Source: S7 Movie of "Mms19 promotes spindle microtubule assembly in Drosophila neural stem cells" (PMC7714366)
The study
The authors examine what the gene Mms19, first known for roles in DNA repair and iron-sulfur cluster delivery, does in Drosophila larval brains. They compare wild type with Mms19P, a loss-of-function mutant carrying a P-element insertion in the third exon of the gene.

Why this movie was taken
It shows surface glia, which are post-mitotic cells, in a dissected Mms19P larval brain; a separate movie shows the wild-type counterpart. The cells express EB1::GFP (green, the only channel), a protein that binds and tracks the growing plus ends of microtubules, so that growing ends appear as moving comets. Single panel, live spinning disk confocal imaging with a 100x objective, one image every 500 ms. The clip has 46 frames; the printed clock runs from 00:00 to 00:22, read as minutes:seconds, which fits the interval. Scale bar 5 µm.

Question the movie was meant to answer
How do growing microtubule plus ends move in non-dividing glial cells of the mutant, and at what speed?

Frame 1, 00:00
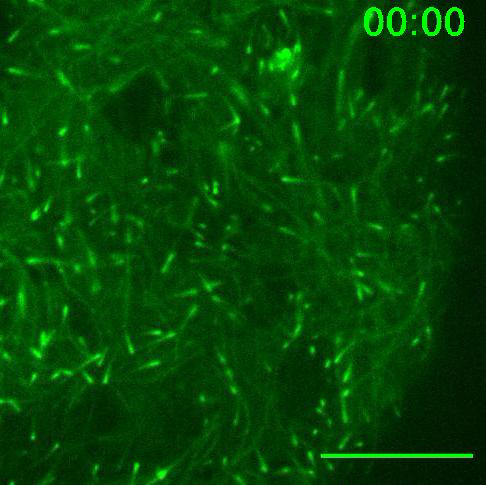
Surface glia form a thin, flat sheath over the larval brain, and here they keep a dense microtubule network in cells that no longer divide. Microtubules grow by adding GTP-tubulin at their plus ends. EB1 recognises the young lattice there and lets go as the nucleotide state matures, so each EB1::GFP comet reports a growing end, with a bright front and a fading tail. A shrinking or paused end normally loses its comet. Following comets in this Mms19P brain asks whether losing Mms19 alters plus-end growth itself, away from the spindle and the demands of mitosis; the speed needs comparison with the wild-type movie.

At the start, the mutant glia clearly have many EB1-capped ends: about a hundred comets, mostly about 0.3–0.7 µm long, are spread through the cytoplasm. They point in many directions, cross one another, and sometimes line up along faint filaments, which are probably microtubule lattice weakly decorated by EB1. This fits a largely non-centrosomal array, with no spindle visible. One compact bright cluster with comets around it could be a local organising site or an EB1 accumulation. The darker, comet-poor patches may be nuclei or other excluded volumes. Growth direction and speed cannot be judged from one frame.

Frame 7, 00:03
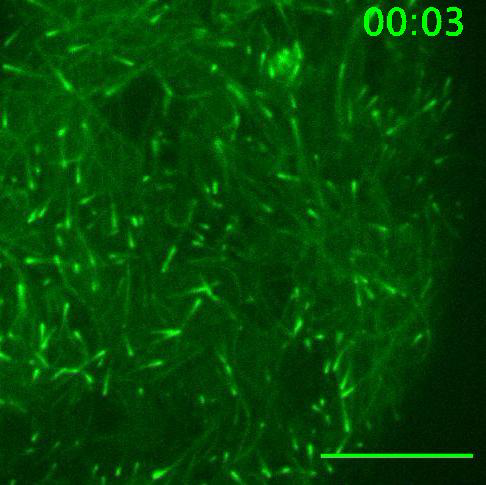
Microtubules in these Mms19P glia are growing, slowly and individually, with no common direction. Most comets persist through these 3 s, and the moving ones creep forward along their own axis, bright end first. A typical moving end gains only about 0.2 µm, roughly 0.06 µm/s; the fastest gain 0.3–0.4 µm, just over 0.1 µm/s. About a third of EB1 spots barely shift, either because those ends have nearly stalled or because they grow steeply through the focal plane. Only the wild-type movie can show whether these rates are slow. The EB1 itself is probably not travelling: molecules exchange in seconds or less, while the cap is renewed as tubulin adds ahead and matures behind.

Neighbouring ends head in different, sometimes opposite, directions, which supports a mixed-polarity, largely non-centrosomal array. Several faint ends brighten, including one beside a dark, comet-poor patch, either because growth resumed or because they entered the focal plane. The compact cluster dims and resolves into separate comets around a core, which favours a local group of growing ends over an inert EB1 clump. Two comets at its rim already edge about 0.2 µm outward, but another, a little farther off, grows toward it.

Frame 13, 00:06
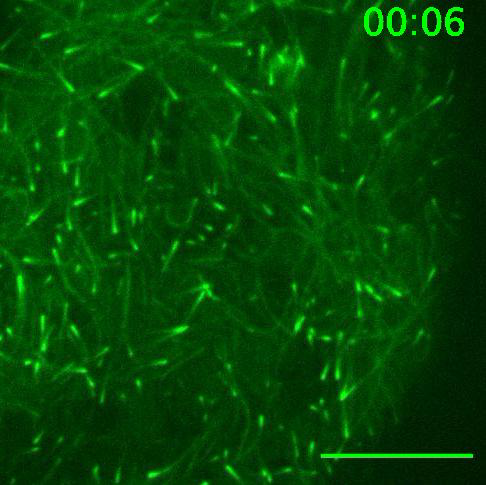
Plus-end growth in these Mms19P glia continues at the same slow, roughly steady pace. Moving ends typically advance about 0.2 µm in 3 s, again near 0.06 µm/s, and only the fastest gain 0.3–0.4 µm. One comet in the comet-rich cytoplasm grows into a star-shaped crossing of filaments and keeps its signal, so at least this end is not stripped of its cap on meeting other microtubules. A hooked filament nearby also shows that some microtubules are sharply bent, perhaps because growth or motors push against obstacles in the thin sheath. One tip of the hook carries EB1 yet hardly advances, so not every EB1-marked end here is elongating in the plane.

A few comets gradually dim in place or after a short advance, probably as the GTP-like cap is lost at a pause or catastrophe, though drift out of focus could look the same. EB1 alone cannot show the shrinkage that might follow. At the compact cluster, the core opens as comets on two sides move farther from it, which would suit a local organising site. Another end is still growing toward the core, nearly head-on to one leaving it, so the polarity there is already mixed.

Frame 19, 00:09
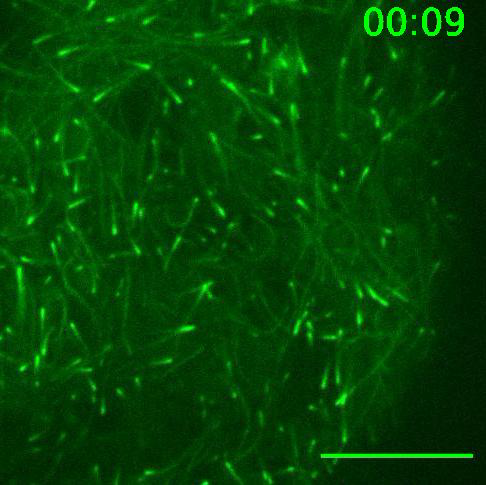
Plus-end growth in these Mms19P glia stays slow and steady. Moving ends advance about 0.2 µm in 3 s and the fastest about 0.3–0.4 µm, so most lie between 0.04 and 0.09 µm/s. Many move in small, even steps, as expected if tubulin addition continually renews the EB1-binding cap.

At the star-shaped crossing, a short EB1-marked arm now extends just beyond the junction, in line with a comet that entered from one side. The oblique end that arrived more recently is still at the junction and has slowed sharply, but it keeps its cap, so contact has delayed it, or bent it out of plane, without triggering catastrophe.

Around the compact cluster, three comets move away from the core on different sides while the core dims, as a local organising site would predict. On one side, however, an inward-growing end meets an outward one almost head-on; the two overlap and then pass, the inward one staying bright. Microtubules of opposite polarity therefore run side by side here, and I see no end actually nucleate at the core.

Turnover continues: several short comets in a small mid-field group fade, while others appear elsewhere, including beside a dark, comet-poor patch. Pausing and regrowth are likely, but movement through the focal plane could contribute.

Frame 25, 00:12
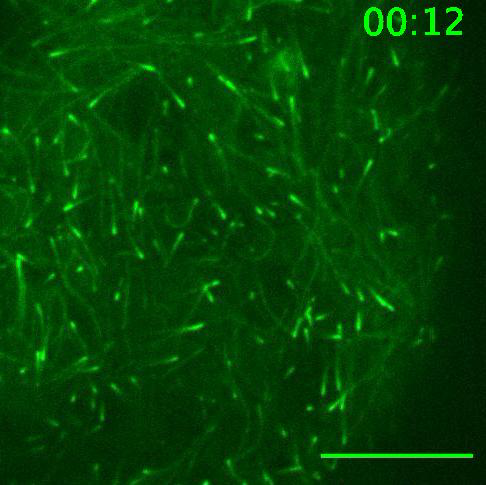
Microtubules in these mutant glia keep growing with little change of pace: moving ends advance about 0.15–0.2 µm in 3 s and most fast ones about 0.3 µm, so a typical rate is still near 0.06 µm/s. Encounters between ends are more informative here. Near the tissue edge, one bright compact signal separates into two comets that diverge, so its brightness probably came from two ends overlapping at a crossing, with both continuing to grow. The branched signal at the star-shaped crossing likewise opens into two separating comets, while the oblique end is still held near the junction. Ends can apparently cross close neighbours without losing their caps, although they may lie at slightly different depths.

At the compact cluster, one end grows outward while another, on the same side, continues toward the dim, diffuse core. A local organising site remains possible, since several ends have left the core, but overlapping microtubules of mixed polarity explain the traffic just as well. Several comets elsewhere fade nearly in place as others brighten, so the growing population turns over while individual ends advance slowly.

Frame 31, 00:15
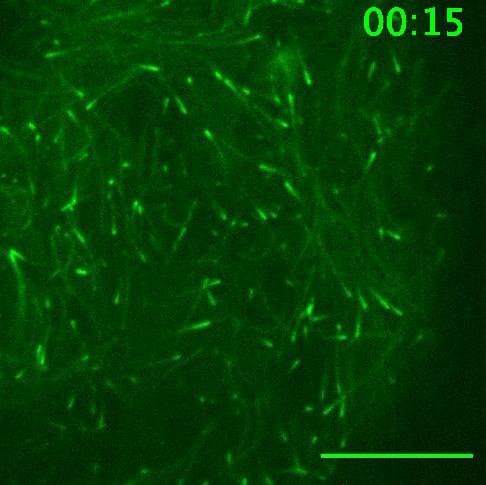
The mutant glia keep adding tubulin at many visible plus ends at much the same slow pace. Moving ends typically gain about 0.15–0.2 µm in 3 s. A long comet in the comet-rich cytoplasm is among the fastest, at 0.3–0.4 µm or about 0.1 µm/s, much as such ends moved before.

At the star-shaped crossing, the oblique end that had been held near the junction finally emerges beyond it, still capped. It was stalled there for roughly 7 s, so the crossing behaved as an obstacle the end could get past, although a tilt out of the focal plane could also hide some growth.

Near the tissue edge, a long comet advances and resolves into two segments in line. Probably two ends are growing the same way along one track, although a gap in a single EB1 coat would look similar. By the diffuse core, ends still grow both away from it and toward it, supporting overlapping mixed-polarity microtubules over a single organising site.

One compact spot lengthens into a comet, as if an end growing through the focal plane turned into it. New comets brighten nearby while the hooked filament and many short comets fade. The whole field also dims, probably from bleaching or focus drift, so fading alone is weaker evidence of catastrophe.

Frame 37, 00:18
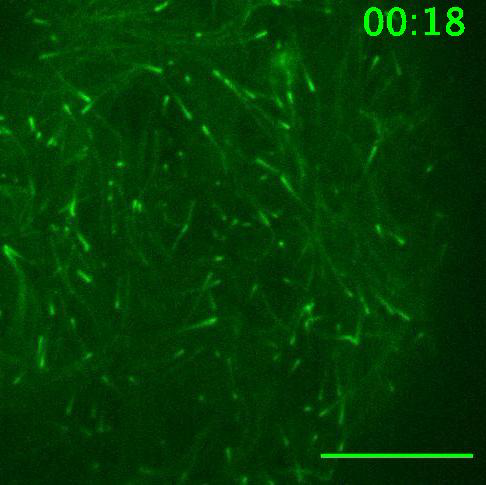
Plus-end growth stays slow in the mutant glia: moving ends gain about 0.15–0.2 µm in 3 s, the fastest about 0.3 µm, so typical ends run near 0.05–0.06 µm/s, perhaps slightly slower than at the start. By the diffuse core, ends still grow both toward and away from it, in keeping with overlapping microtubules.

Some ends change heading as they grow. One short comet in the comet-rich cytoplasm swings from nearly transverse to clearly oblique over several frames while still advancing. Its tip is probably following a curved path, either because the microtubule is bent by forces or obstacles in the thin sheath or because it is guided by a neighbour.

Near the tissue edge, two ends converge into a bright corner, and elsewhere one end reaches another comet's trailing part. Both pairs keep their EB1 caps, so contact has not triggered immediate catastrophe, though they may lie at different depths. The branched signal that opened earlier now fades, leaving pausing, shrinkage or focus drift unresolved.

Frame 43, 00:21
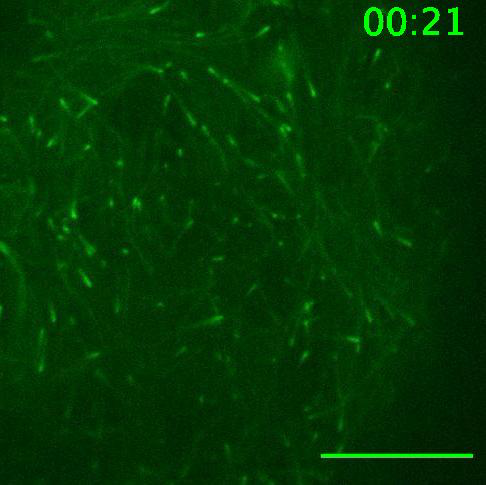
Microtubule plus ends in the mutant glia keep elongating slowly, with no clear change of pace since the last interval: moving ends gain about 0.15–0.2 µm in 3 s, and the fastest about 0.3 µm, so most lie between 0.04 and 0.09 µm/s.

The corner near the tissue edge now shows what followed one encounter. The two ends that had converged there have crossed, one continuing past the other with its EB1 cap intact, so they either grew over each other at slightly different depths or tolerated contact. In the comet-rich cytoplasm, a V-shaped pair persists while its two tips advance in opposite senses, one toward the apex and one away. The end growing away also separates from a third end on nearly the same arched line beside a dark, comet-poor patch. Both cases support mixed polarity on closely neighbouring tracks.

New compact signals brighten while several long comets thin, probably as ends start, pause or change depth. Dimming across the field, likely bleaching or focus drift, prevents a catastrophe count.

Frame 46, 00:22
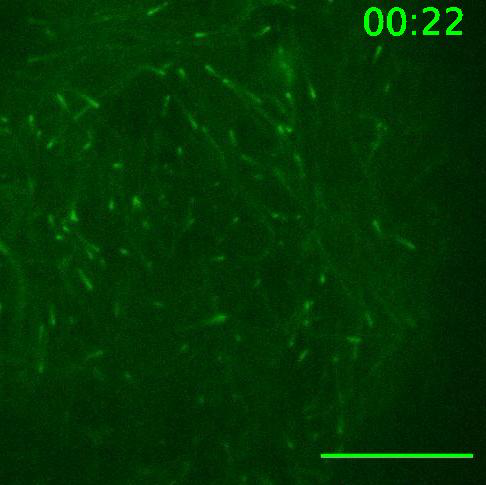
Plus-end growth in the mutant glia stays slow to the end of the clip. Over about 1.5 s a typical moving end gains only about 0.1 µm. The whole sequence therefore shows individual ends that keep adding tubulin slowly, with mixed polarity and at most a modest slowing over the clip; whether Mms19 loss affects the rate needs the wild-type movie.

In the comet-rich cytoplasm, one wedge-shaped comet forks and resolves into two ends that advance side by side and diverge slightly. They were probably closely apposed microtubules growing the same way and now splaying apart; EB1 alone cannot show whether one branched from the other. So neighbouring ends can run parallel as well as opposed.

A few spots brighten, including one toward the tissue edge, while several comets thin, but general dimming still prevents separating catastrophe from bleaching or focus drift.

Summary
The post-mitotic surface glia of this Mms19P brain maintain a dense microtubule array with many slowly growing plus ends. EB1::GFP binds the young lattice behind each growing tip, so comets advance as tubulin adds ahead and the older lattice matures and loses EB1. At 00:00 about a hundred comets pointed in many directions, with no spindle visible. From 00:03 to 00:22 well-defined ends advanced along straight or gently curved paths, with at most a modest slowing late. Neighbouring ends grew in opposite as well as parallel directions, which supports a mixed-polarity, largely non-centrosomal network. Ends often met other microtubules and kept their caps: one stalled at a star-shaped crossing from about 00:07 and emerged at about 00:14–00:15, two passed head-on near the compact cluster (00:06–00:09), and a converging pair crossed near the tissue edge (00:18–00:21). The cluster dimmed to a diffuse core by 00:12, with ends moving both toward and away from it. Comets appeared and faded throughout, but fewer were visible late, when bleaching or focus drift had dimmed the whole field.

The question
The movie answers the mutant half of the question fairly clearly. Plus ends move individually and without a shared direction. Clearly moving ends have a median near 0.06 µm/s (about 3.5 µm/min); the middle half lie between 0.04 and 0.07 µm/s, and the fastest reach 0.10–0.12. About 40% of tracked EB1 spots barely move, and ends tilted out of the plane are underestimated. One long comet in the comet-rich cytoplasm, among the faster ends, gains about 1.3 µm from 00:06 to 00:22, near 0.08 µm/s.

The same tracking in the wild-type movie gives a median of 0.060–0.065 µm/s, against 0.057–0.059 here, and a larger share of clearly moving spots (about 80–85% against 62–67%). In that clip all comets jump ahead together at four points, as if time points were missing; ignoring this would exaggerate the wild-type speed. The mutant ends are therefore at most slightly slower here, by about 5–10%, and image quality differs between the clips. With one movie of each genotype, an effect of Mms19 loss is suggested but not established; several brains of each, imaged at matched depth and temperature, are needed.

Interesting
1. Two ends on nearly the same arched line move apart (00:06–00:22), and two others near the cluster pass head-on (00:06–00:09). Antiparallel microtubules may share bundles or tracks. I am confident of the opposite motion, but not of bundling. Dual-colour EB1 and tubulin imaging, with super-resolution or electron microscopy, would test it.

2. The compact EB1 cluster loses over a third of its signal by 00:06, while comets in the rest of the field have not yet dimmed. Three comets leave it on different sides, but another grows toward it throughout. It may be a weak organising centre moving out of focus, or a transient group of ends. Confidence is low. Fast z-stacks with a γ-tubulin or centrosome marker, and regrowth after cold depolymerisation, would distinguish these.

3. A sharply hooked filament keeps its shape from about 00:03 to 00:15, and its EB1-marked tip moves less than about 0.1 µm in that time. Either a nearly paused end keeps its EB1, or the tip grows out of the plane while confinement, motors or crosslinkers hold the bend. The bend and the still tip are clear; the cause is a guess. Tubulin imaging in z-stacks would show whether the tip elongates, and laser cutting whether the bend springs straight.

